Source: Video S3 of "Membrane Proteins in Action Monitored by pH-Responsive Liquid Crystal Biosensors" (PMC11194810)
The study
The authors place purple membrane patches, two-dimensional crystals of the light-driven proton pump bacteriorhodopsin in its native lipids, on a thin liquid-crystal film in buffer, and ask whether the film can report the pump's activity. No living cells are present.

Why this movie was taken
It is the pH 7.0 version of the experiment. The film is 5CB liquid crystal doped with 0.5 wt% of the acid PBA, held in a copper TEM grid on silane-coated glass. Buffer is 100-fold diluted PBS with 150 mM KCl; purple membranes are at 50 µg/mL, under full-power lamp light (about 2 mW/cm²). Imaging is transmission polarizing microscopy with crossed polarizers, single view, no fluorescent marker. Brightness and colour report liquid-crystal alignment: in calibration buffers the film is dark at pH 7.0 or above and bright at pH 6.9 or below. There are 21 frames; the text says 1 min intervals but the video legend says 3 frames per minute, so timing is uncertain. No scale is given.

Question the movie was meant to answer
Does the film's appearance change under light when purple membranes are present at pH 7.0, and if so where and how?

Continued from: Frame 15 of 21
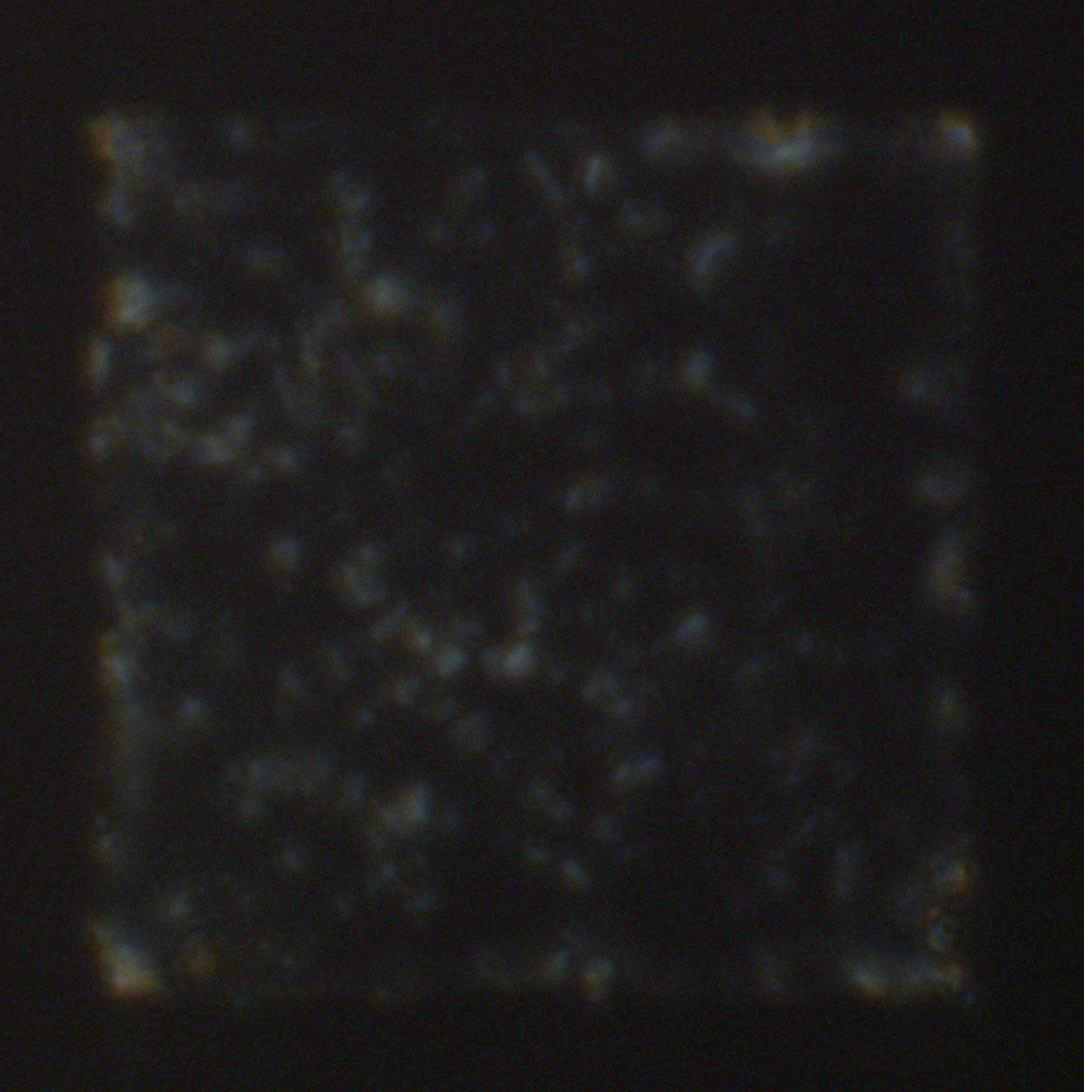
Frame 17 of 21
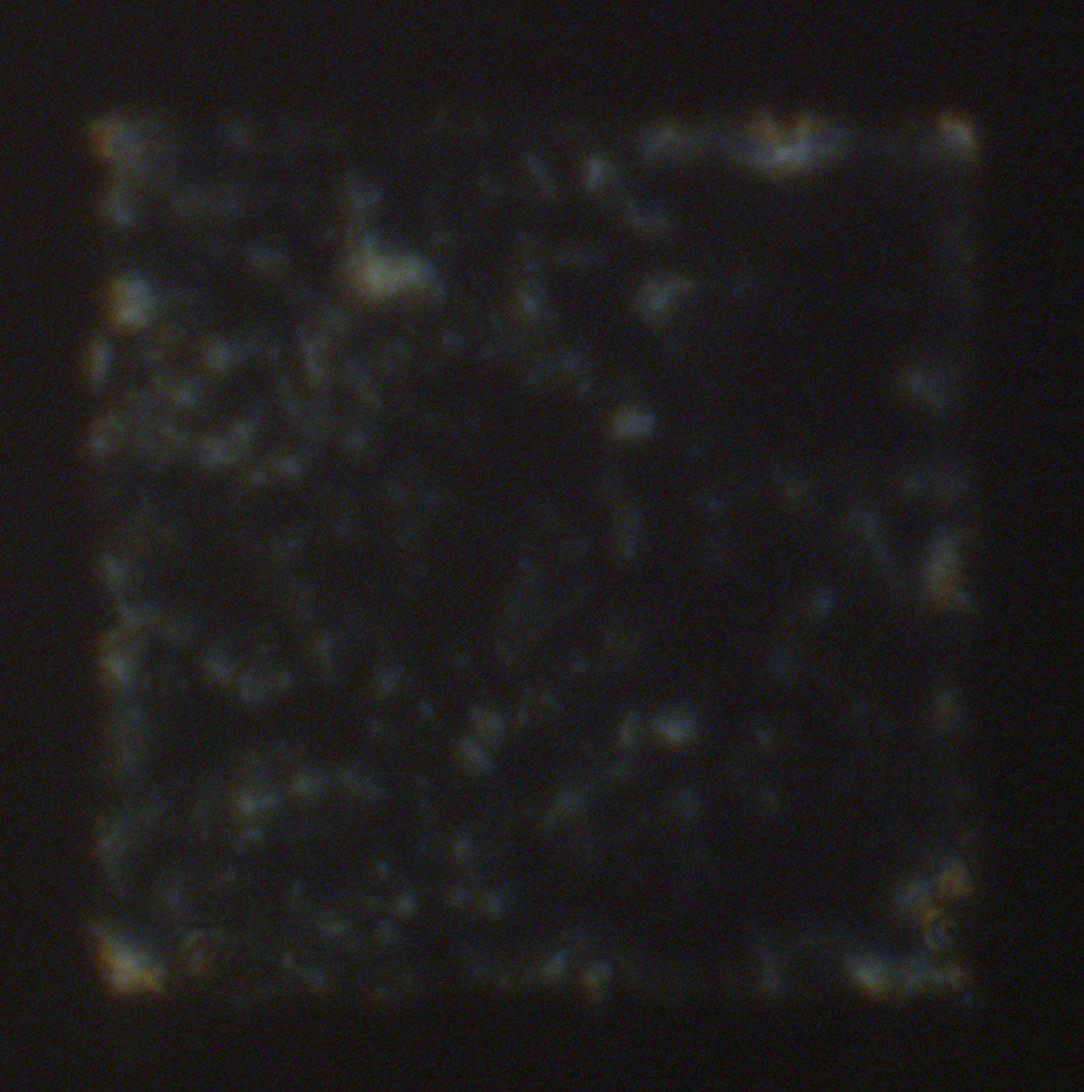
The interface is still redistributing its tilted domains, and upright anchoring has recovered across much of the centre. The L-shaped domain and its neighbours leave that area or fade between frames 15 and 16, too quickly to trace securely, and it stays largely dark at frame 17.

The flow then slows. Two upper domains shift toward the side bar with the stationary cluster and downward, by about 6% of the opening in the first step and only 1 to 3% in the second. One of them had probably been moving toward the top bar just before, so the flow has changed direction as well as speed. Between frames 16 and 17 nearly all domains low in the square move together by 3 to 5% toward the same bar, those nearest it bending downward. Such shared, changing motion fits an uneven interfacial flow rather than patches wandering independently.

Near the upper end of the stationary region, a modest spot and its surroundings become one larger, brighter domain by frame 16, then hold. Drifting membrane patches may be gathering there, perhaps concentrating proton release over PBA, but aggregation alone could also disturb anchoring. With dark film persisting and no clear net spread of tilt, bulk acidification remains unlikely; pumping is still unproven.

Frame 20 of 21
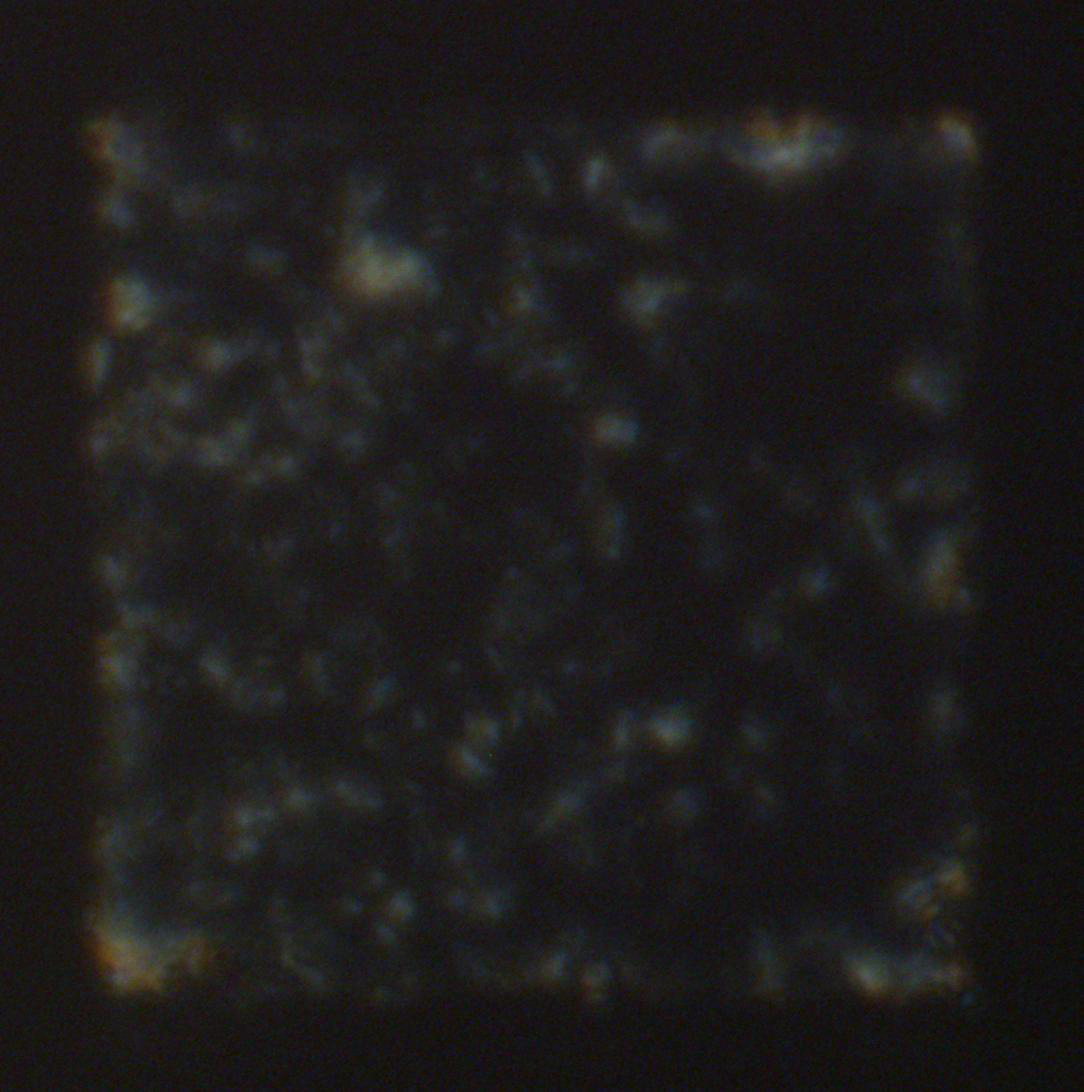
The interface has largely stopped moving, but its tilt is still slowly increasing: domains that earlier turned over between frames now keep recognizable shapes and neighbours from frame 17 to frame 20, while light passing through the film rises by about 9% and the tilted area by about a tenth. The brightest, long-established domains hardly change, so the gain is not simply a brighter lamp; it comes from weaker and newer ones. The dense cluster by the side bar barely moves. A few central domains creep about 2% of the opening toward that bar, and some low ones near it slide about 1.5% toward the lower corner, so residual flow is slow and uneven. It has probably weakened, perhaps because adsorbed membranes crowd or pin at the surface.

This persistence suggests that much of the earlier turnover came from transport rather than from local acidity switching on and off. Slow strengthening in place could reflect proton release outpacing reuptake, buffering and diffusion beneath settled patches, but continued adsorption disturbing anchoring without pumping fits equally well.

The clearest single change is at the lower corner on that side, where tilt merges along the bottom bar by frame 18, then holds. Dark film remains extensive, so bulk pH still appears not to have crossed the switch.

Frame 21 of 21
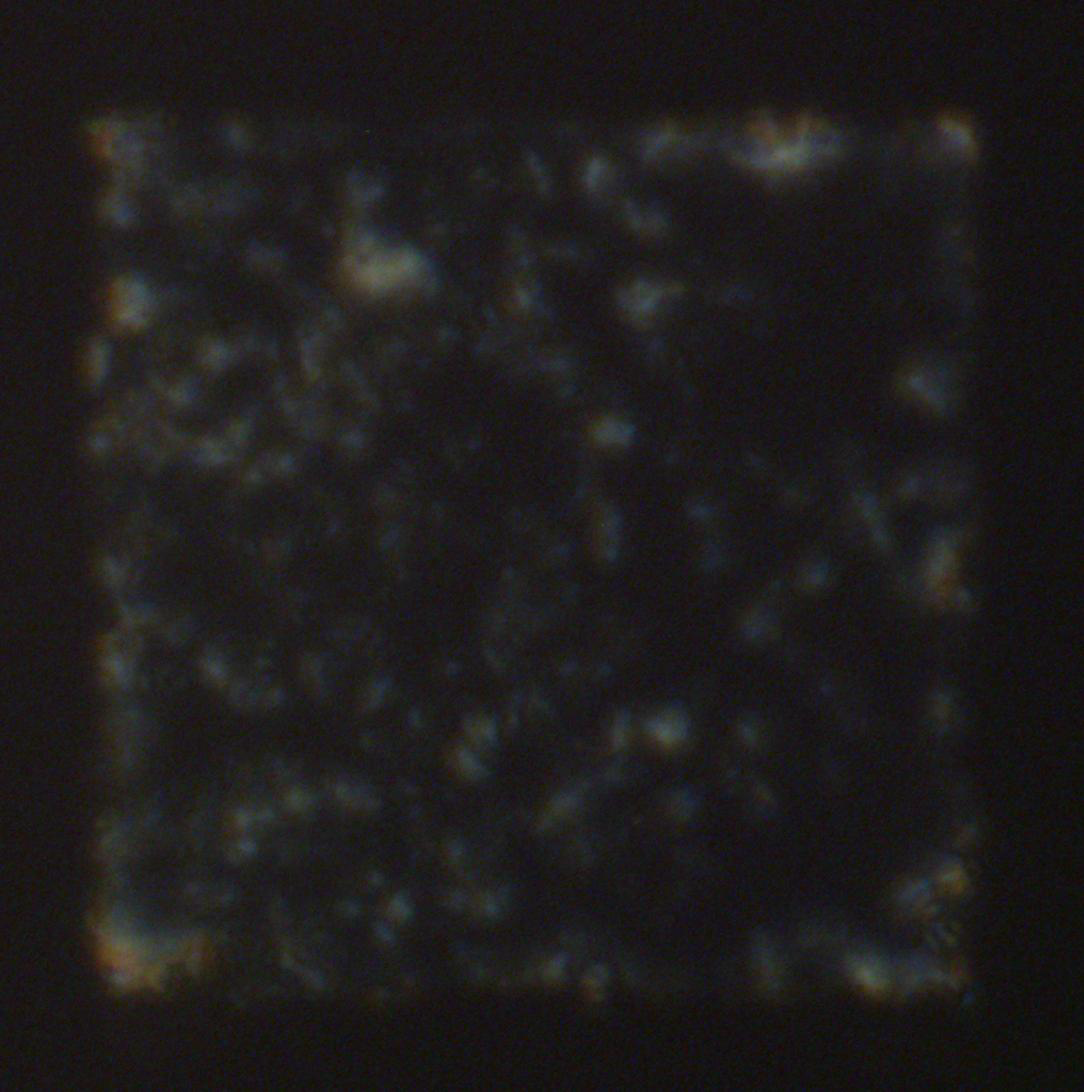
The interface ends the movie nearly motionless, though its tilt is still creeping up: light through the film rises by about 4% in this last step, and no domain visibly recovers upright anchoring. Domains beside the bars and in the lower square hold their places, while a few central ones shift by less than about one percent of the opening, mostly toward the side bar with the stationary cluster. That fits the same weak residual flow, although a shift this small is close to the limit of what one step can show. The response has therefore not clearly reached a plateau.

Across the movie, then, the film does respond: a mostly dark interior becomes a patchwork of tilted domains that first turns over and travels, then persists and slowly strengthens amid extensive upright 5CB. Bacteriorhodopsin acidifying PBA close to adsorbed membranes could explain this without bulk pH crossing the switch, but membranes disturbing anchoring without pumping could too. Separating them would need the same membranes in darkness or with inactive pumps, or a test of whether tilt reverses when the light goes off.

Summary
PBA at the buffer interface probably holds 5CB upright while its carboxylates are ionized, keeping the film dark; in related films, deprotonated PBA at the water interface sets this alignment [PMC6794618]. Protons released by illuminated bacteriorhodopsin could protonate PBA and let 5CB tilt, although reuptake and buffering oppose this because open patches enclose no compartment. Through frame 8 (7 min at 1 min per frame, or about 2.3 min at 3 frames per minute) the interior stayed dark, and only film beside the copper rearranged. Faint tilted domains appeared at frame 9 (8 or 2.7 min) toward one corner and peppered most of the square by frame 10, strongest by the opposite side bar. Over frames 10–17 (9–16 or 3–5.3 min) they changed, moved and vanished, with upright anchoring recovering where they left; tilted area grew clearly up to frame 14, then levelled off. Between frames 14 and 15 a group travelled toward one side bar, slowing as it approached. From frame 17 to 21 (16–20 or 5.3–6.7 min) most domains held their places with slow residual drift, while light through the film rose by about 14%. Much of the film stayed upright throughout.

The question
Yes, the film's appearance changes, but the movie answers only partly, because it shows where and how without establishing the cause. Frames 1–8 show a dark interior, frames 9–10 the onset, frames 13–17 growth, turnover and transport, and frames 17–21 a nearly motionless patchwork that still slowly strengthens. Tilt arises as scattered domains, many away from copper, and is densest along one side bar and in some corners; it is never uniform. This fits local acidification beneath purple membranes without bulk pH crossing the switch. Membranes disturbing anchoring without pumping would look similar. The movie includes no dark period, membrane-free film or inactive pump, so dependence on light and pumping remains untested.

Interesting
First, domains travel with their shapes largely kept, and upright anchoring recovers behind them (frames 14–15). Those farthest from the side bar move about 13% of the opening and those nearer it about 8%, closing up and turning along the bar, as in a flow meeting a barrier. The source of tilt is probably carried on a fluid interface, perhaps as membrane aggregates. I am fairly confident of transport, less so of the carrier. Fluorescently labelled membranes plus tracer beads could separate membrane movement from 5CB flow.

Second, onset is delayed, then widespread within about two frames. This could be membranes settling, or protons accumulating to a sharp anchoring threshold. The delay is clear, its cause uncertain. Varying light at fixed membrane concentration, pre-settling membranes in darkness, and changing buffer strength would distinguish them.

Third, motion slows late while domains persist and the weaker ones keep brightening, so the response has not clearly reached a plateau. Adsorbed membranes may crowd, aggregate or pin, which could concentrate proton release. In a companion movie of the study, in which the film starts bright, spots hold their positions from the start and multiply, so travel is not a necessary part of the response. I have good confidence in the slowing and low confidence in its cause. Tracking labelled patches at several densities, then switching the light off, would test whether they stay put while tilt reverses.

